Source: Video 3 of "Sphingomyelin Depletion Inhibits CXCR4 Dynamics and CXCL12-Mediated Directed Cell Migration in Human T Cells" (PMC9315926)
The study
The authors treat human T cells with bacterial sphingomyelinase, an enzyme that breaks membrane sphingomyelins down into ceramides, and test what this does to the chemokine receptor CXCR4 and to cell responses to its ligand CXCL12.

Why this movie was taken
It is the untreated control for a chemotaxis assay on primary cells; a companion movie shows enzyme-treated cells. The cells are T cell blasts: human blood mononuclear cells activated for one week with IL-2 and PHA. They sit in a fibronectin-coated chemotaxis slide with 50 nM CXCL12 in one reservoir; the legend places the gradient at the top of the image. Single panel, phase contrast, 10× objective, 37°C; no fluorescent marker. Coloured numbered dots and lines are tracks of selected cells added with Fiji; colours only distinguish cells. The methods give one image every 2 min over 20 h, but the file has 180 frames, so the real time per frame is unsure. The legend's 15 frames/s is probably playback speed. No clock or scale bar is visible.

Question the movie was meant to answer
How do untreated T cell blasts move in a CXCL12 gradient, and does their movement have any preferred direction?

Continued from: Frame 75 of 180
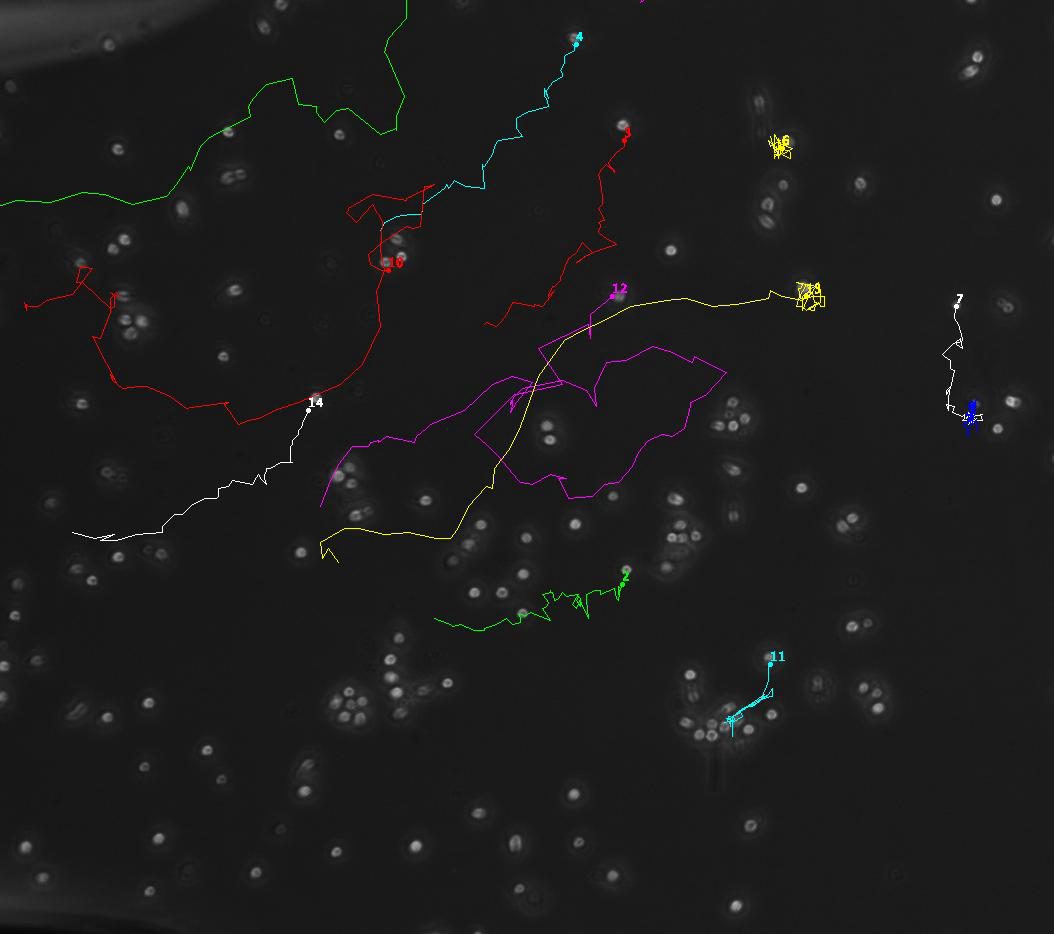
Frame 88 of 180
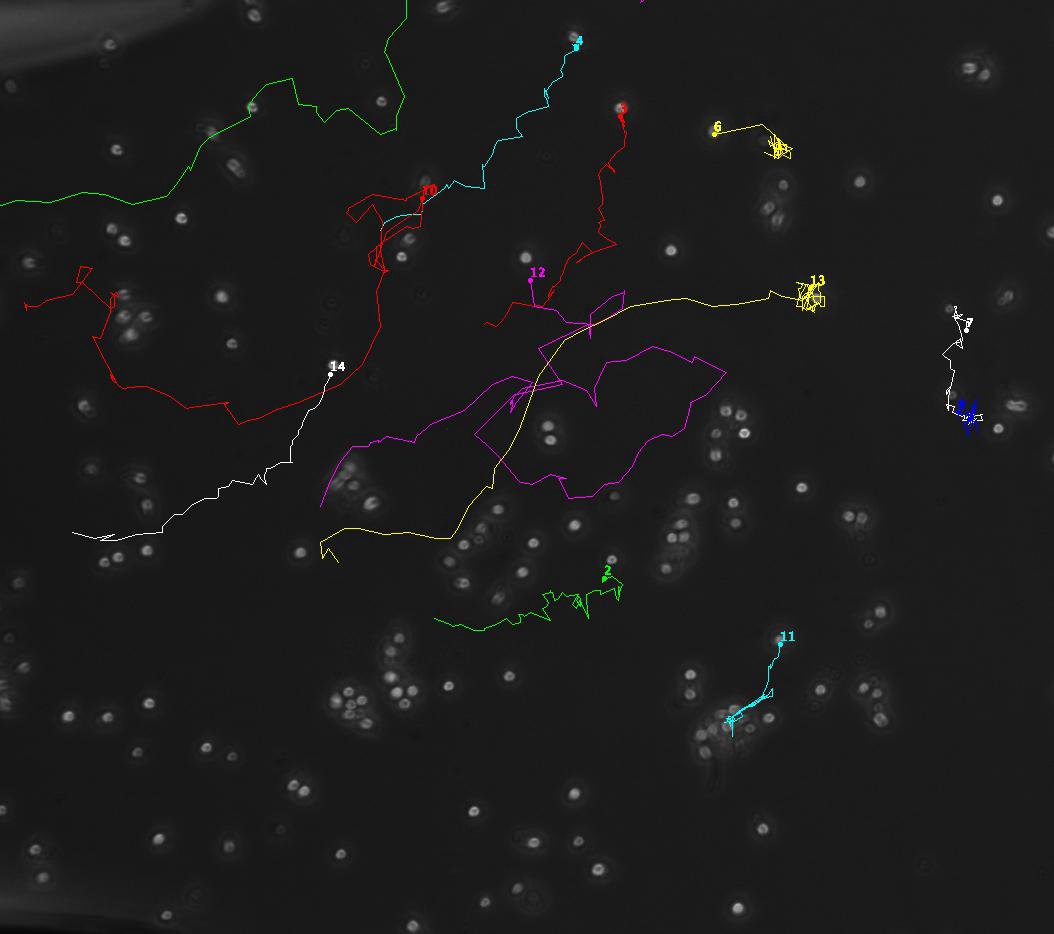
The blasts keep pausing, releasing and re-polarising, and the sourceward bias stays modest. Cell 10 lingers beside the pair for most of the interval, then leaves toward CXCL12 while both neighbours stay. The contact was therefore reversible, as a transient LFA-1–ICAM-1 attachment would be, although a spontaneous pause next to other cells would look the same.

Cell 12 also pauses, then reverses sideways against the shared drift before turning sourceward. That sequence fits losing one actin-driven front and building another elsewhere, with CXCR4 perhaps biasing only the last turn. Its body blurs while moving and sharpens when slower, supporting motion or focus as the cause of elongated profiles.

Cells 14, 3 and 11 creep sourceward, but cell 7's earlier advance stops and slightly reverses; 4 stays parked and 13 stays tethered. The blast at track 6, confined until now, breaks away: it rounds the edge of its group and swings sideways, leaving only a faint cell behind. It had been touching a restless neighbour, so which of the two left is uncertain, but the body itself travels, and this is a release rather than a jump of the tracking mark.

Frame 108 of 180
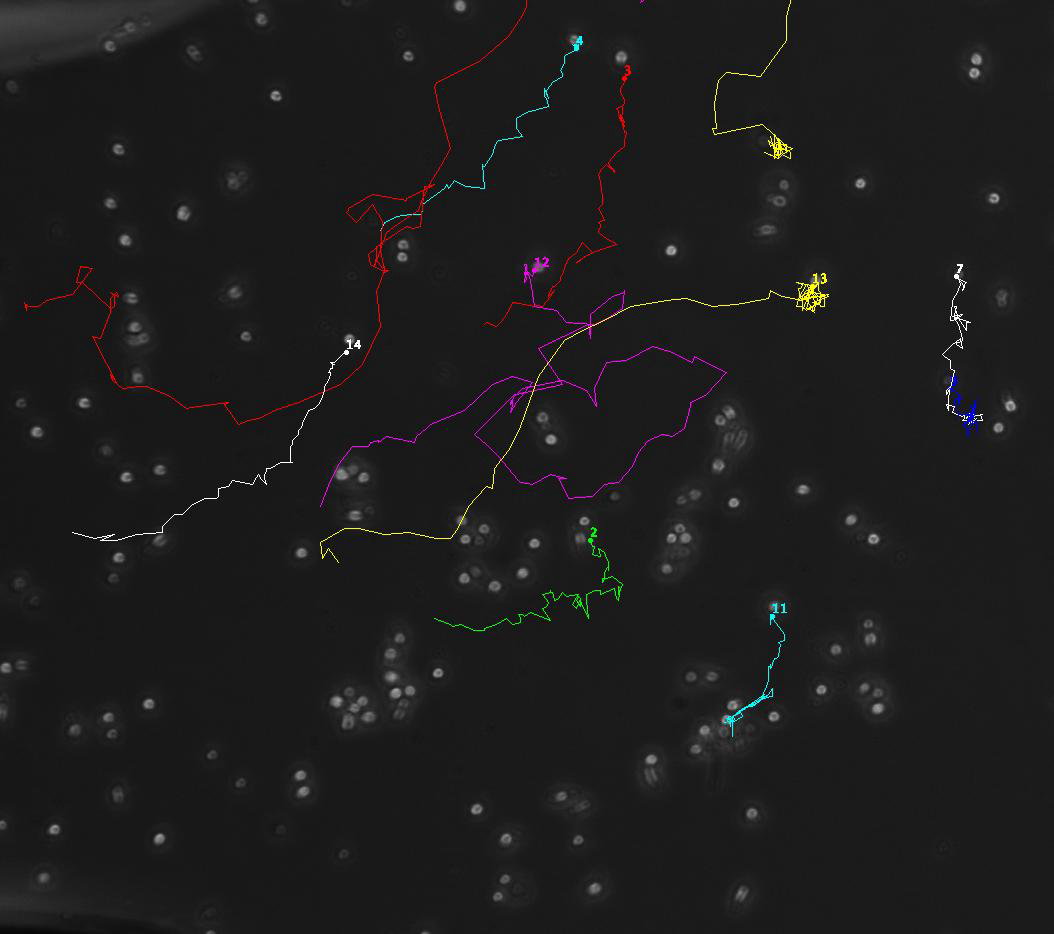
The tracked blasts that gain ground now do so almost entirely toward CXCL12, their most consistent bias so far. Cell 10, freed from the pair, runs sourceward out of the field, and the blast on track 6 does the same after a bend across the gradient. Cells 3, 7, 11 and 14 creep the same way, and cell 2 turns from its long sideways crawl to climb with a small loop. Cell 8, long confined, has left its neighbours and begins to creep sourceward along the way cell 7 took. Cells 2 and 8 also shift slightly against the shared drift, so flow explains this poorly.

CXCR4–Gαi signalling probably biases where the actin front forms, but two cautions apply: blasts that exit cannot be seen turning back, and untracked movers climb only a little more often than they descend, about 12 to 9. Cells 4 and 12 gain almost nothing and 13 stays tethered, so cell 12's fast phase has ended; receptor desensitisation or adhesion could hold it. The cluster near track 11 appears to loosen, and untracked cells appear on its far side from the source, possibly having left it.

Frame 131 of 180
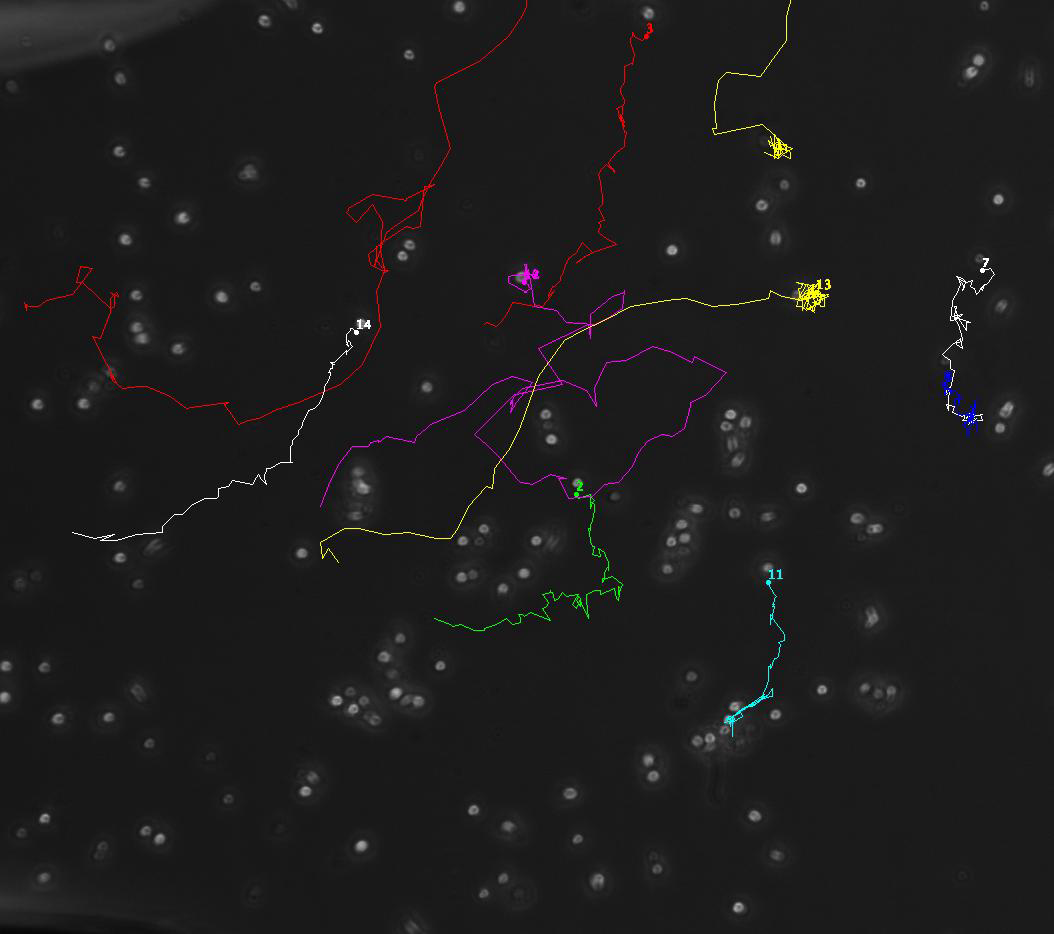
The sourceward bias persists among the tracked blasts at a slower pace, and it now shows more clearly in the untracked ones. Untracked movers climb about twice as often as they descend (roughly 15 to 8), with no shared sideways component left. The steadiest is a blast that appears to leave the cluster beside track 13's first sourceward bend and crawls almost straight toward CXCL12, with neighbours left behind. Such a path fits a front kept oriented by CXCR4–Gαi signalling, and because no one selected this cell, it modestly offsets my worry about selected tracks.

Cells 2 and 3 climb by about four cell diameters each, 2 ending with a sideways edge against the earlier drift; 11 gains about three, 14 and 8 less. Cell 7 dips, then crosses the gradient with little net climb. Cell 12 makes only a small local loop, and 13 stays tethered. The four-cell group nearby changes arrangement yet remains together, so its contacts, perhaps through LFA-1–ICAM-1, are flexible rather than rigid.

Cell 4, parked for a long time, dims over a few frames until only a dark, blurred disc remains near its place, and its track ends. It has probably died or lifted off the fibronectin out of focus; it did not crawl away.

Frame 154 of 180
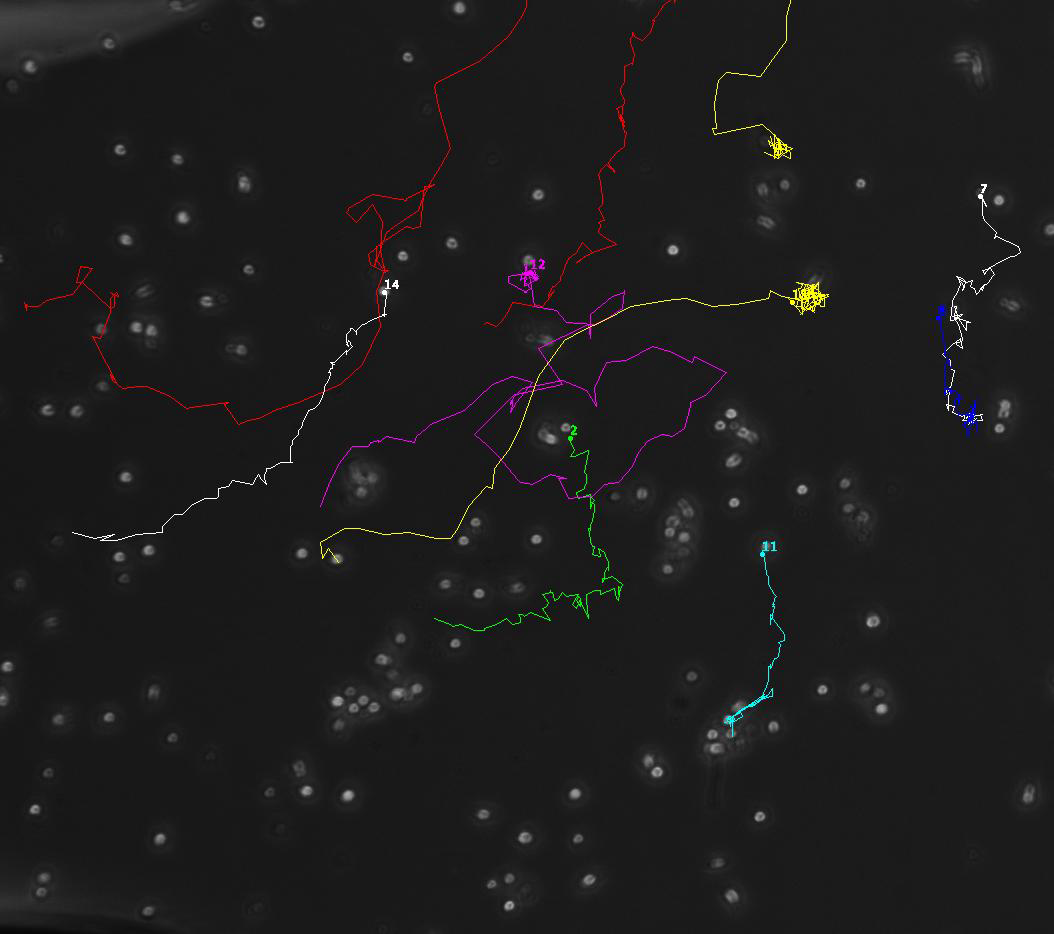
The blasts climb toward CXCL12 more clearly again, so the slowdown of the last interval was temporary. Cell 3 leaves the field sourceward, and cell 7 finishes its run across the gradient, then turns sharply and climbs. Cell 8, confined for the first half of the movie, makes its main advance, about four to five cell diameters along nearly the same way that cell 7 took earlier. A shared gradient direction would produce this, though a trail or a better surface left by the first cell could too. Cell 14 edges sideways before a late step sourceward, while cell 11 gains less and slows. Cell 7's turn fits a new actin front forming on the source-facing side, perhaps through CXCR4–Gαi, though chance reorientation could match it.

Untracked cells agree: the earlier straight climber continues, then meets another cell, after which identity is unclear. An elongated profile also appears to leave the cluster beside track 12's start and runs obliquely sourceward.

Cell 2 climbs until it comes up against a pair, where all three rearrange; LFA-1–ICAM-1 contact could slow it, as may have happened to cell 10. Cell 12 stays parked and 13 tethered, so ligand exposure alone does not keep every blast moving.

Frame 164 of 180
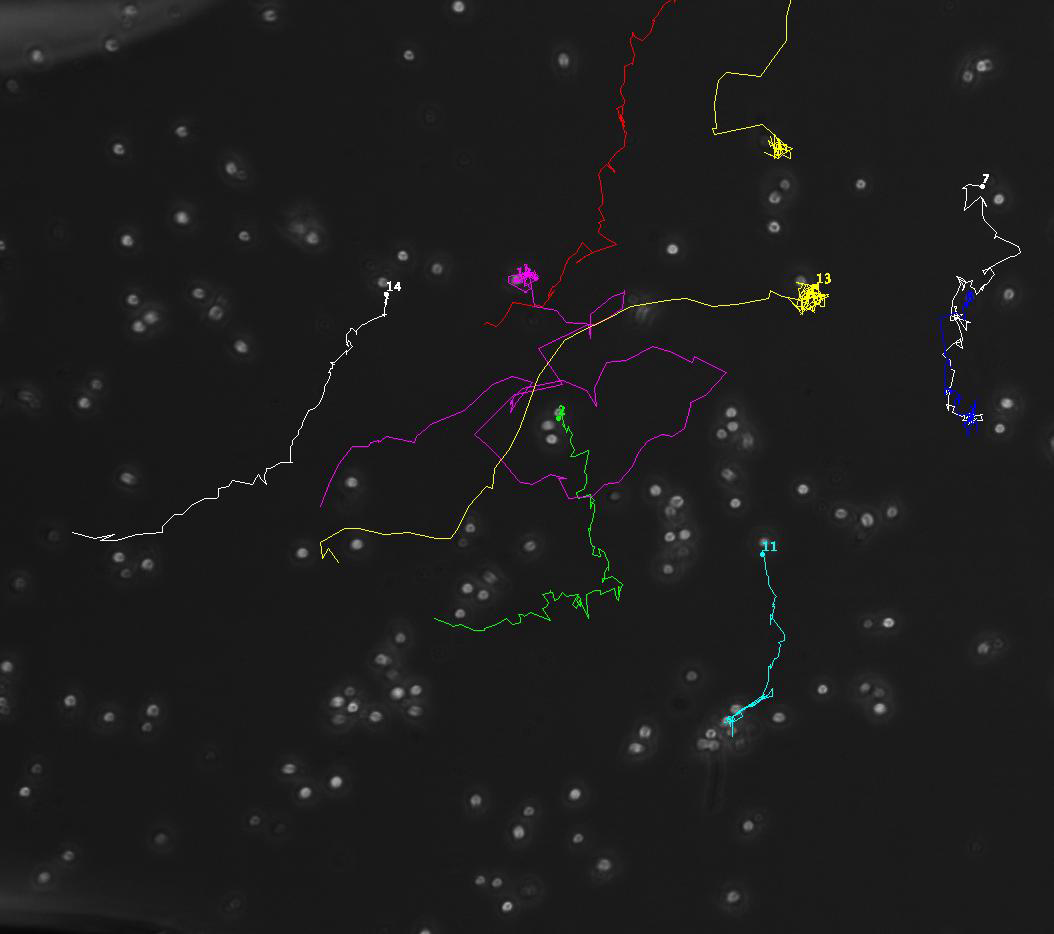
Directed crawling now comes mainly from untracked blasts. The cluster beside track 12's start splits: at least one cell stays behind, while what looks like a touching pair heads toward CXCL12, slowly at first and then in a long run past cell 14. The pair's advance through stationary cells argues against shared flow. One actin-driven leader may be towing a neighbour through LFA-1–ICAM-1 contact, but the second, blurred body could be part of the same moving cell. Another untracked blast beyond cell 12 also climbs steadily. Both runs fit CXCR4-biased fronts, without proving them.

The bias still does not hold everywhere. The oblique runner noted earlier loses its climb and bends across the gradient. Cell 7's climb ends in a small loop, and cell 2 gains only slightly beside the pair before jittering. Cells 11, 12, 13 and 14 barely change position, so responsive and parked blasts continue to coexist under the same ligand supply.

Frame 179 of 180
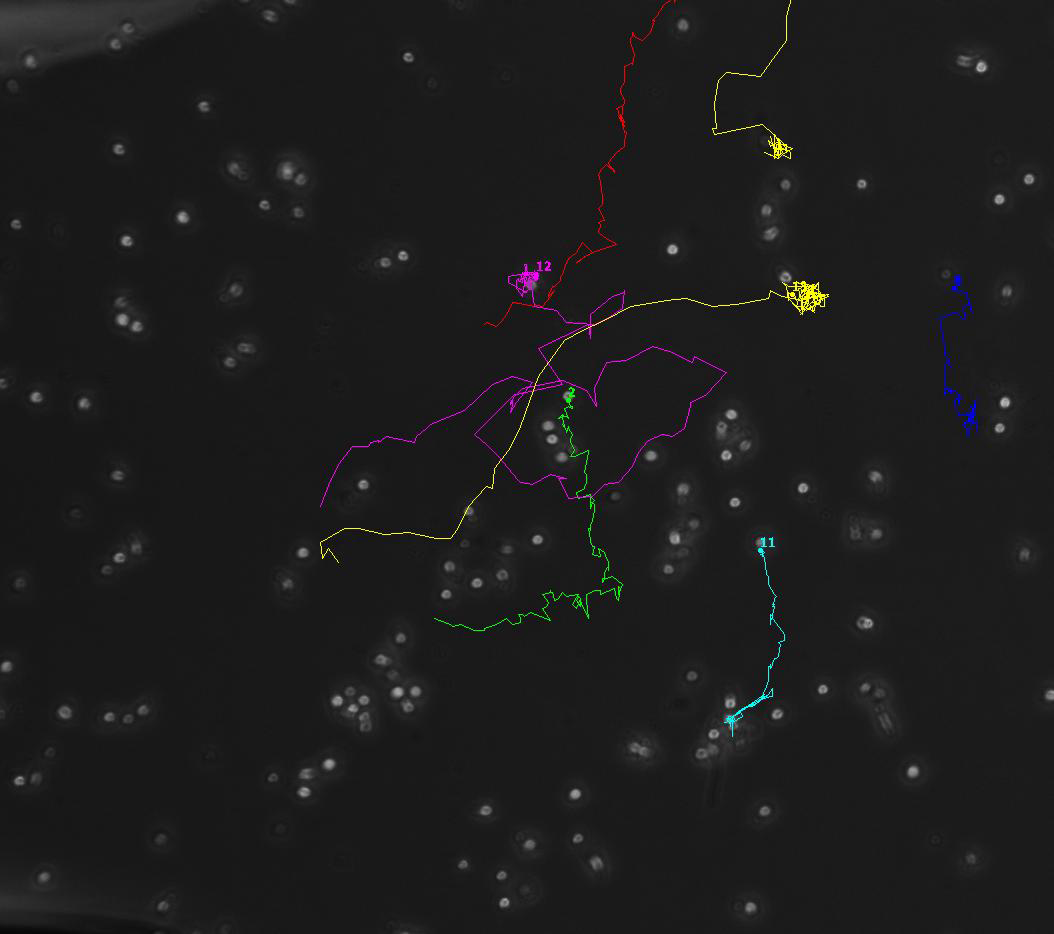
The blasts end the movie still crawling by stops and turns, with a slow sourceward bias. The touching pair makes one more quick sourceward advance, then settles; both bodies stay distinct, so two cells travelled together. Cells 2, 8 and 14 creep the same way, 2 leaving its neighbours. Untracked movers climb about twice as often as they descend, roughly 17 to 7. The oblique runner turns back from the source and joins the pair cell 2 left, so its actin-driven front still works without holding a sourceward heading. Near cell 11, a three-cell row breaks up and untracked blasts crawl across the gradient or away from the source. The group beside cell 2's start also spreads apart, consistent with reversible LFA-1–ICAM-1 contacts. Cells 11 and 12 stay local, and 13 swings out and back around its anchor.

Tracks 7 and 14 vanish, but cells remain nearby, so this does not show detachment.

Overall, nearly every tracked blast that travelled gained ground sourceward, while many others stayed parked. The untracked movers came to share this lean after the early sideways phase. This supports a modest, intermittent bias, probably through CXCR4–Gαi; without a uniform-ligand control, it does not prove chemotaxis.

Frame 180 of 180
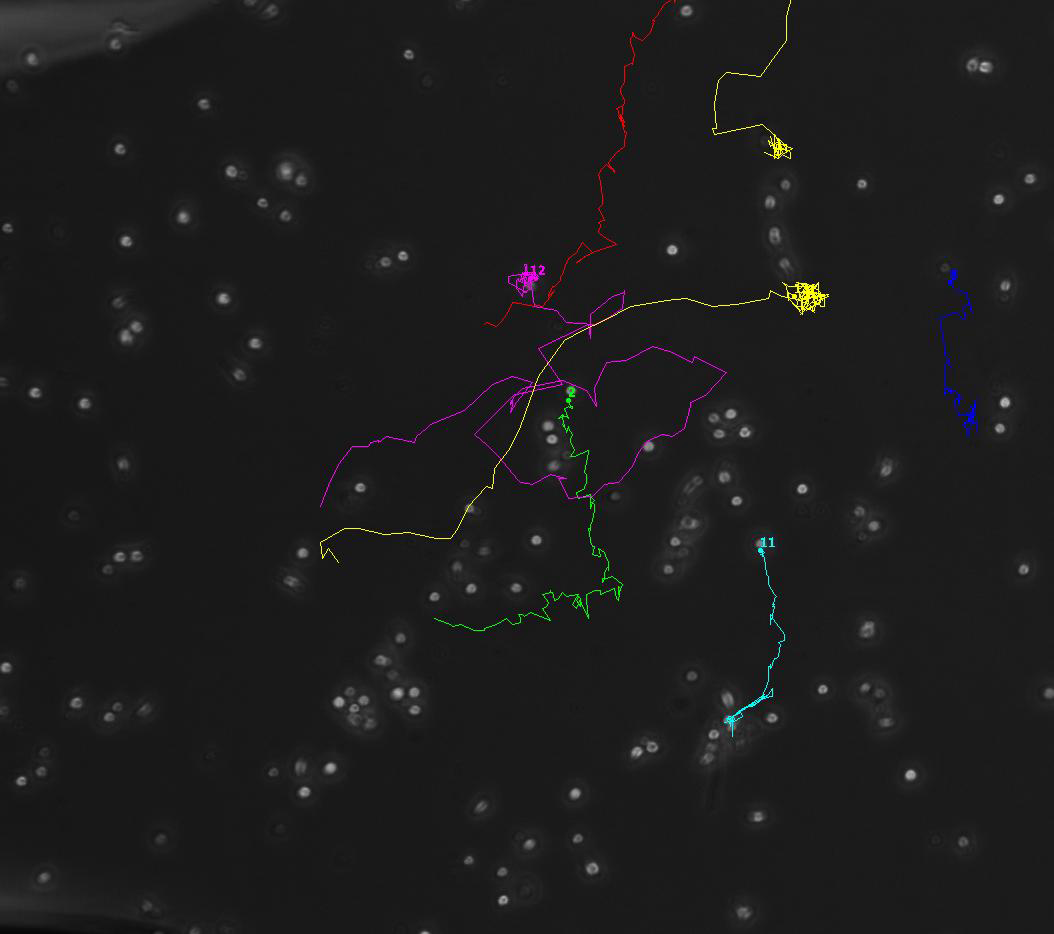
Over this single interval the tracked blasts gain no lasting ground toward CXCL12. Cells 2, 11 and 12 stay within the jitter of their tracks, so the final picture still stands: parked and motile cells coexist under the same ligand supply.

A few cells are still active. Cell 13's own body, just outside its tangle, shifts slightly sourceward, toward its neighbours, and becomes longer and blurrier. It has made such excursions before and come back, so this is more likely another swing about its anchor than a new climb. The four-cell group beyond the loose chain near cell 11 rearranges but stays together, again suggesting flexible contacts, perhaps through LFA-1–ICAM-1. At the near-source end of that chain, the end cell now looks elongated, and the round cell beside it is most likely a member at that group's edge that has swung toward the chain. These short moves could be continued actin remodelling or passive rocking of loosely attached cells. They are too brief to show CXCR4-guided steering, and leave the case for a modest, intermittent sourceward bias unchanged.

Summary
These T cell blasts crawl on fibronectin toward or across CXCL12, individually and intermittently. From other work, CXCR4–Gαi signalling biases an actin-driven front while myosin II retracts the rear; neither is resolved here. At frame 1 most blasts are round, alone or clustered. By frame 37 several have travelled diagonally, partly sourceward and partly sideways; cell 13 has finished its fastest run and then only wobbles around one spot. By frame 75 cell 12 has made a broad loop and resumed climbing, cell 10 has turned sourceward and come back to a pair, and cells 3, 4, 7 and 14 have climbed more slowly. By about frame 100 cells 10 and 6 have left the field sourceward, and by frame 154 cell 3 has too; cells 2, 7, 8 and 11 have climbed, cell 12 is parked and cell 4 has faded out. To frame 180 some blasts still creep sourceward, while many others have hardly moved throughout. Real timing is unsure: 2 min per frame gives about 6 h, but the stated 20 h gives about 6.7 min.

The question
Partly. Untreated blasts move by runs, pauses and turns, with wide differences between cells. The tracked blasts that travelled mostly ended nearer the CXCL12 side. A rough tally of the untracked movers, counting each interval separately, shows two phases. Up to frame 52 they go the same sideways way about 73 times against 16, with no sourceward lean (43 up, 44 down). After frame 108 the sideways lean is gone (43 against 45) and they climb about 62 times against 27. The companion treated movie, counted the same way, shows little lean overall (about 40 up, 33 down). So there is a preferred sourceward direction, but it is modest, late and intermittent: cells 10 and 12 reverse (frames 52–75), cell 13 stops, and many cells never leave. Work using the same kind of slide reports that untreated Jurkat cells sense CXCL12 gradients [PMC12532918]. The tracks were selected, some switch cells, the tally misses the fastest runs, and there is no uniform-ligand or CXCR4-blocked control here, so chemotaxis is likely rather than proven.

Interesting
1. The population changes heading from sideways to sourceward around frames 52–64. Still neighbours rule out stage drift. An early weak flow on loosely held cells that later faded, or a gradient still forming or tilted, could each explain it. The shift is clear, its cause is not. Image a fluorescent dextran of similar size alongside passive beads.

2. Speed and lasting direction seem uncoupled. Cell 13 runs fastest, then for over 140 frames shifts by most of a cell diameter each frame without leaving its spot, and cell 12 parks after about frame 88, while slow cells 3 and 14 keep climbing. One firm attachment, receptor desensitisation or passive rocking could hold such cells. Confidence is moderate, from few cells. Track all cells with surface CXCR4 and actin reporters, then block integrins.

3. Contacts and trails may regulate travel. Cell 10 pauses beside a pair and leaves (frames 75–108), cell 2 slows beside another (frame 154), a touching pair travels together (frames 158–168), and cell 8 follows almost the same way that cell 7 took from the same group many frames earlier. Reversible LFA-1–ICAM-1 adhesion or a surface trail is possible; confidence is low. Compare pause lengths with and without LFA-1 blockade at varied density.

